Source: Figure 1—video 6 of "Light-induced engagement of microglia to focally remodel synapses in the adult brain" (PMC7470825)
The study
The authors use a two-photon laser to make very small focal injuries at single synaptic sites in the retrosplenial cortex of living, anaesthetised adult male mice, through a cranial window. They image neurons and microglia before and after, and ask what part microglia play in structural changes at synapses.

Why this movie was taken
It is an example of the Near-Bouton-PD experiment (the title card in the file), in which a line of about 1 µm is irradiated about 0.5 µm from an axonal bouton, so that the imaged axon is not hit directly. Green is EGFP (Thy1 promoter, a subset of cortical pyramidal neurons), here an axon; red is tdTomato in microglia (Cx3cr1-CreERT2, tamoxifen-induced), here a microglial process; yellow is overlap of the two, taken as apparent contact. An orange line marks the laser target. In the protocol, stacks were taken before damage (0 min) and every 10 min up to 120 min; the clock in the frames is in minutes. Single panel; the scale of this movie is not stated.

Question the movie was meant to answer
Does the shape of the axon and its boutons change after laser damage nearby, and where are microglial processes relative to them over time?

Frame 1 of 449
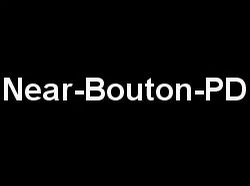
The system is a cortical axon and the microglia that patrol around it, in the retrosplenial cortex of a living, anaesthetised mouse. The axon, from an EGFP-expressing pyramidal neuron, carries boutons, swellings where synaptic vesicles and mitochondria gather and transmitter is released onto partner cells, most of them unlabelled here. In other in vivo work, most cortical boutons persist for days, while microglia extend and retract fine processes within minutes, briefly touching synapses. Those processes also converge on injured tissue, guided largely by ATP and ADP acting on P2Y12 receptors. Here tdTomato reports the microglia, and overlap with EGFP suggests contact, though light microscopy cannot prove that membranes touch.

The experiment injures roughly 1 µm of neuropil about 0.5 µm from a bouton, so the imaged axon should meet the consequences of damage rather than the beam itself. It tests whether the axon or its boutons then change shape, and whether microglial processes are present when they do. One example can show timing and proximity, but not cause.

This frame holds only the title naming the near-bouton injury, so neither cell is visible yet. The state of the axon, and whether a microglial process already lies nearby, must await the 0 min baseline.

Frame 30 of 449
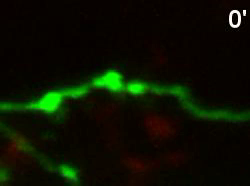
At baseline, before injury, the axon is intact and carries three en passant boutons, two large ones and a smaller one close beside the middle one. Cytosolic EGFP fills the axon, so its signal roughly tracks local volume. The boutons shine because they are wider than the shaft, which thins to a faint neck between the middle and smallest boutons. This spacing and the smooth shaft suggest ordinary presynaptic swellings rather than the beading of a sick axon, though one time point cannot show that they are stable.

Microglial tdTomato appears only as weak, separate patches a short distance from the axon, probably parts of processes cut by the imaging depth. None clearly overlaps its boutons. A second EGFP-labelled neurite nearby does overlap with tdTomato, a possible routine contact. Microglia are therefore already within easy reach of the axon, so a later contact need not mean long-distance recruitment. The laser target is not yet marked.

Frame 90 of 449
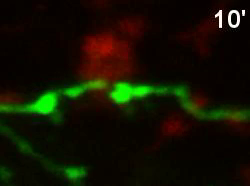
Within 10 minutes of the injury, whose target lay just beside the middle bouton, microglial tdTomato has built up as a broad mass over the lesion and reaches down to the axon. This speed fits processes already nearby converging on the damage, probably along ATP released from injured neuropil. Laser lesions can leave an autofluorescent core [PMC7769883] that would add to so diffuse a signal, but the same study's microglia-depleted example shows no such rise, which favours microglia. The mass overlaps the shaft next to the bouton, an apparent contact.

The axon has changed at the same place. The middle bouton has shifted away from the lesion and toward its small neighbour, so the neck between them is no longer distinct, and an apparent gap now separates it from the shaft on its other side. EGFP there falls to about half that of neighbouring shaft but not to background, so a thinned, stretched or out-of-focus stretch is likelier than a break, though blur could bridge a very short one. Swelling tissue or the arriving microglia could have pushed the bouton, and the frames cannot tell which. The outer bouton keeps its general shape, so the axon's response is local so far.

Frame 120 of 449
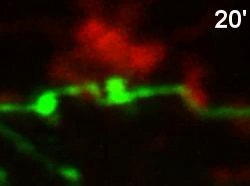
The axon is probably still continuous and remodelling beside the injury. A thin, bent EGFP strand now joins the shaft to the base of the middle bouton across the former apparent gap, which further weakens the idea of a break; the earlier gap was more likely a stretch too thin or too far out of focus to show clearly. The middle bouton has lengthened across the axon's line, toward the lesion, while its small neighbour has dimmed and become less distinct from the shaft. Cytoplasm may have redistributed between them, or the bouton may have been pulled or rotated within disturbed neuropil.

Microglial tdTomato over the lesion has strengthened, covers about twice the area and has spread into several lobes. Growth and reshaping fit arriving process endings better than autofluorescence alone. The brightest lobes stay off the bouton, but overlap persists on the shaft beside the bent strand, and another process now overlaps the axon's distant bend. Contact is therefore not confined to the most deformed site.

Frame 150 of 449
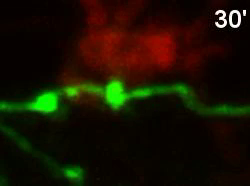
The axon is continuous and its path beside the injury has straightened, which makes a lasting break very unlikely. Its shaft now runs directly into the side of the middle bouton, where a thin bent strand looped beneath it 10 minutes ago. That is fast for regrowth, so the shaft was probably bent or displaced in disturbed neuropil and has partly relaxed, although a small change in focus could add to this. The middle bouton has become a compact oval, still elongated across the axon, and a narrow neck again sets it apart from its small neighbour. The outer bouton has become more wedge-shaped.

The microglial mass has dimmed and spread sideways over the lesion, with process-like branches leading into it, so its endings are still rearranging. The process at the distant bend has withdrawn or left focus, and the axon there remains intact, suggesting a passing contact. Overlap persists on the shaft between the two large boutons, around a small varicosity, so microglial contact continues as the axon straightens.

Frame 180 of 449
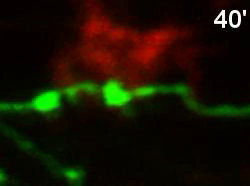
The microglia are reorganising their endings around the injury, and their apparent contact with the axon is shifting rather than simply ending. The diffuse tdTomato mass has resolved into more distinct arms, with faint extensions reaching toward the shaft beside the outer bouton and toward the distant bend. Overlap has weakened on the shaft between the two large boutons, but tdTomato now reaches the neck beyond the middle bouton and slightly overlaps its small neighbour.

The middle bouton is still changing shape: its side facing that neighbour has bulged along the axon, turning the upright oval into a lopsided wedge. The outer bouton has rounded again, while the varicosity between them has become less distinct. Local cytoskeletal change or movement of cytoplasm could underlie this, as could tilting in the disturbed tissue. The bulge and the new overlap appear in the same 10-minute sample, so their order is unknown. EGFP dims where the shaft meets the middle bouton, probably at a thin or out-of-focus neck, but the axon shows no fragmentation.

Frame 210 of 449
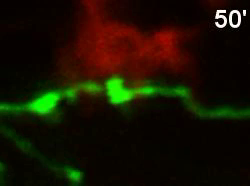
The middle bouton is still being remodelled: the lopsided wedge seen 10 minutes ago has become a boot shape, with one arm pointing toward the lesion, the other running along the axon into the neck, and a deeper notch between them. Faint tdTomato lies in that notch and overlaps the neck, so a microglial ending may be indenting the bouton. Uneven cytoskeletal support or tilting of the bouton would look similar. The small neighbour now shows less overlap, and the outer bouton has stretched along the axon again, so its shape is fluctuating rather than changing steadily.

The microglia have drawn in their separate arms and spread into a more even, sheet-like mass, fed by a process from farther away. A shallow dim patch within it lies somewhat farther from the axon than the marked laser target. It could therefore be a gap between processes as easily as endings arranged around injured material, as in other laser lesions. The extension toward the outer bouton has weakened while the one toward the distant bend stays faint, leaving contact mainly around the middle bouton.

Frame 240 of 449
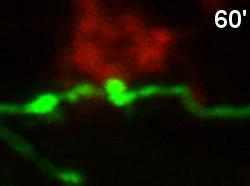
The microglia have shifted their apparent contact onto the middle bouton itself. A tdTomato-filled lobe now meets the tip of the arm facing the lesion, where the two signals overlap, while overlap on the neck has nearly gone. Faint tdTomato remains in the notch, so an ending could still indent the bouton there, but the bouton's own cytoskeleton or a tilt in the tissue could equally hold this shape. The arm has rounded into a knob, making the bouton two-lobed, and the small neighbour has dimmed and merged further into the shaft. On the other side, a second swelling has become distinct on the shaft between the middle bouton and the varicosity beside the outer bouton.

The sheet-like mass has opened into a ring of thicker lobes around a larger dim centre. The centre lies mostly beyond the marked laser target, away from the axon, and the frames do not show what it holds, so endings surrounding injured material and a space between processes both remain possible. Faint tdTomato has strengthened beside the distant bend, so microglial sampling there appears intermittent. The shaft narrows where it enters the middle bouton, but remains about as bright as ordinary distant shaft, and the axon shows no spreading fragmentation.

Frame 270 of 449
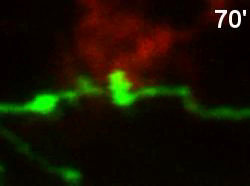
The middle bouton is lengthening toward the lesion. Its base stays in place on the axon while its tip reaches farther into the microglial territory, making it about 30% longer across the axon and turning the two-lobed bouton into a column with a small side bump. This fits extension or traction better than displacement of the whole bouton. Cytoskeletal growth, pulling by attached microglial endings or contracting injured neuropil could each do it, and tilting could add to it; its jagged edge may be slight tissue motion during scanning. The shaft joining it on the side of the outer bouton has dimmed, as a stretched or tilted segment would. The swelling on that shaft has also dimmed and now points a faint stub toward the lesion, hinting at a shared local force, although the second neurite has dimmed too, so focus may have changed. The varicosity beside the outer bouton is little altered.

The microglial mass is dimmer overall, but its lobes still surround a dim centre, and the strongest lobe is now on the side nearer the distant bend. TdTomato overlaps more of the bouton's tip and lies along its notched side, so apparent contact increases as the bouton extends. The outer bouton remains compact.

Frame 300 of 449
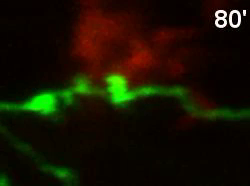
The middle bouton's extension is partly reversing: the column has shortened by about a sixth, its side bump has gone, and its tip has broadened into a blunt head. A bouton that lengthens and then shortens within 20 minutes fits fluctuating cytoskeletal support or changing traction better than steady growth, though tilting could contribute. Overlap at its tip has weakened, so contact may be loosening as the bouton retracts, but one sample cannot give their order.

The swelling nearer the middle bouton, a faint stub 10 minutes ago, has become a distinct knob on the lesion side, and the shaft joining it to that bouton has brightened. Cytoplasm probably refilled them or they came back into focus, since the neighbouring neurites have also changed. A shared pull toward the lesion now looks less likely, because the two swellings are behaving differently.

The microglia keep their separate lobes around the dim centre, which has therefore lasted at least 20 minutes. Another process now crosses the axon beyond its distant bend, with overlap on an intact shaft, which supports intermittent sampling there.

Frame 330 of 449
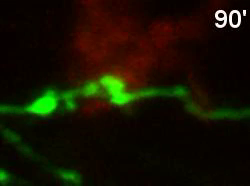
The axon is bending beside the injury. The middle bouton's head has leaned toward the outer bouton while its base stays near its former place, and the knob on the adjoining shaft has moved the opposite way, closing most of the gap. Converging neighbours suggest that the intervening shaft has shortened, slackened or tilted out of the plane, perhaps through axonal tension or local movement of the neuropil. The middle bouton now has two lobes joined at a waist, so its shape is still unsettled. The separate varicosity beside the outer bouton now sends a short stub to the side away from the lesion, so the deformation is not simply a pull toward the injury; the stub could be a small outgrowth or a tilted swelling. The middle bouton's small neighbour has almost merged into the shaft, meaning either lost local volume or a shift in focus.

The microglial mass has dimmed and its centre is less distinct, so the ring was not a lasting arrangement. Overlap persists at the middle bouton's head, while a new tdTomato patch lies across the axon from the lesion, beneath the approaching knob. Microglia may therefore now flank this stretch. At the distant bend, a process still overlaps intact shaft.

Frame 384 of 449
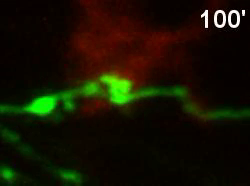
The middle bouton is changing shape largely on its own. Its base and the adjoining shaft hold their places, but its upper part now bulges toward the distant bend, filling in the former waist, while the head has narrowed to a point facing the outer bouton. The knob, the stub beside the outer bouton and the neighbouring shaft barely change, so whole-tissue movement or refocusing explains this poorly. Cytoplasm was probably redistributed within the bouton as its cytoskeleton shifted or local traction changed, although tilting of this one swelling remains possible. The knob stays close by, so the earlier convergence has not relaxed.

The microglia have merged their lobes into a more continuous mass with an arm reaching away from the axon. Overlap persists at the bouton's head, and the patch across the axon from the lesion has remained, so microglia may still flank this stretch. The process at the distant bend also stays, overlapping intact shaft, so contact there has now lasted for two samples without visible harm.

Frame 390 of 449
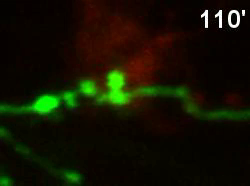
The middle bouton has returned to an upright, two-lobed form within 10 minutes: its pointed head and side bulge are gone, and a rounded head sits over a waist and a base that has barely moved, so the bouton again reaches farther toward the lesion. It last showed a similar waist at about 90 minutes, which favours reversible changes in cytoskeletal support, traction or tilt over steady loss or growth of the bouton.

The knob on the adjoining shaft has become rounder and brighter and now stands apart, so the convergence has partly relaxed. A thin bent strand dips from it into the base of the middle bouton, much like the one at 20 minutes. The varicosity beside the outer bouton is also more distinct. This stretch therefore looks more beaded, perhaps as cytoplasm gathers in swellings or as tilted segments come into view. The links between the swellings are at least as bright as distant shaft, so the axon appears continuous.

The microglia are strongest beside the middle bouton's head, with slight overlap at the thin neck toward the distant bend. The patch beneath the knob has gone, so that flanking was temporary, and new patches lie near the distant bend.

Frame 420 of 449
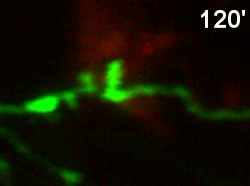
The middle bouton has extended toward the lesion again, two hours after injury. Its rounded head and waist have become a slim column on a flattened base, like its form at about 70 minutes but longer, the longest seen, with its tip now level with the original laser target. The bouton is therefore not settling, and may be in a second and larger extension. The microglial lobe beside its head has dispersed as it lengthened, which argues against a sustained pull by that lobe, although fainter tdTomato still surrounds the column and pulling between samples would be missed. Cytoskeletal change, shifting tissue tension or tilt remain possible.

The knob has dimmed and now rises on a short stalk from a shaft visibly continuous with the outer bouton, so the axon looks less beaded than 10 minutes ago. The neck toward the distant bend has also filled in. The shaft between the knob and middle bouton is thin, but its EGFP is about as bright as distant shaft, so the axon most likely remains continuous.

Microglia remain diffuse and dim over the lesion, and a patch now touches the underside of the bouton's base, so apparent contact has moved again.

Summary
Cortical axons release transmitter from boutons, while microglia patrol the surrounding tissue with motile processes. At 0 min the EGFP axon carried two large boutons and a smaller one, with only sparse microglial tdTomato nearby. By 10 min after the injury, microglial signal had gathered over the lesion, fitting processes drawn to damage, probably by released ATP, and the axon beside it was displaced with an apparent gap, where EGFP was dim but not absent. A thin strand spanned that gap at 20 min and the shaft had straightened by 30 min, so a lasting break there was unlikely.

The middle bouton then changed shape repeatedly: boot-like at 50 min, two-lobed at 60, a column at 70, shorter at 80, leaning at 90, two-lobed and upright at 110, and at 120 its longest column, with the tip level with the laser target. The microglia brightened at 20 min, surrounded a dim centre clearly from 60 to 80, and became weaker and more diffuse from 90 to 120 min. Their apparent contacts kept moving. The axon showed no spreading fragmentation, and at the end the thin stretch beside the middle bouton was about as bright as distant shaft.

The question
The movie answers partly. In this axon, shape did change after nearby damage, most strongly in the bouton beside the lesion: compare frame 30 (0 min) with frames 90, 120, 240, 270, 330 and 420. The outer bouton changed less. Microglial processes lay over the lesion by 10 min and stayed close to the axon, overlapping the shaft first, the upper part of the middle bouton from about 60 to 110 min, and the underside of its base at 120 min.

Timing and proximity are therefore visible, but cause is not. The movie has one baseline and no undamaged axon for comparison. In the same study's microglia-depleted example, no tdTomato gathered, yet a stalked swelling projected from an axon near the target by 10 min and persisted to 120 min. Some axonal shape change therefore does not need nearby microglia, though two single examples cannot show how much microglia add. Tilt and focus may add to apparent shape change, and overlap does not prove membrane contact.

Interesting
1. The middle bouton's extension toward the lesion appeared at 70 min, shrank by 80, and grew again at 110–120 min to its greatest length, even as the microglial lobe beside its head dispersed at 120 min. It could reflect recurring cytoskeletal growth or traction. I am fairly sure of the shape change, but not of its mechanism. Faster volumetric imaging with labelled actin, repeated after microglial depletion, would separate growth, pulling and tilt.

2. The dim centre within the microglia, clear from 60 to 80 min and indistinct at 90 min, could mean processes briefly surround debris and then clear it or disperse. My confidence is low, because it lay mostly beyond the marked laser target and could be a gap between processes. Labelling debris and lysosomes, then reconstructing the lesion by electron microscopy, would test this.

3. Two different small swellings changed on the neighbouring shaft. The varicosity beside the outer bouton, present at 0 min, put out a short stub away from the lesion by 90 min; a second swelling nearer the middle bouton became a knob by 80 min and stood on a stalk at 120 min. They could be outgrowths or new boutons, or mild beading. I am moderately sure they changed, but not that they are synaptic. Labelled synaptophysin and imaging over following days would show whether they acquire vesicles and persist.

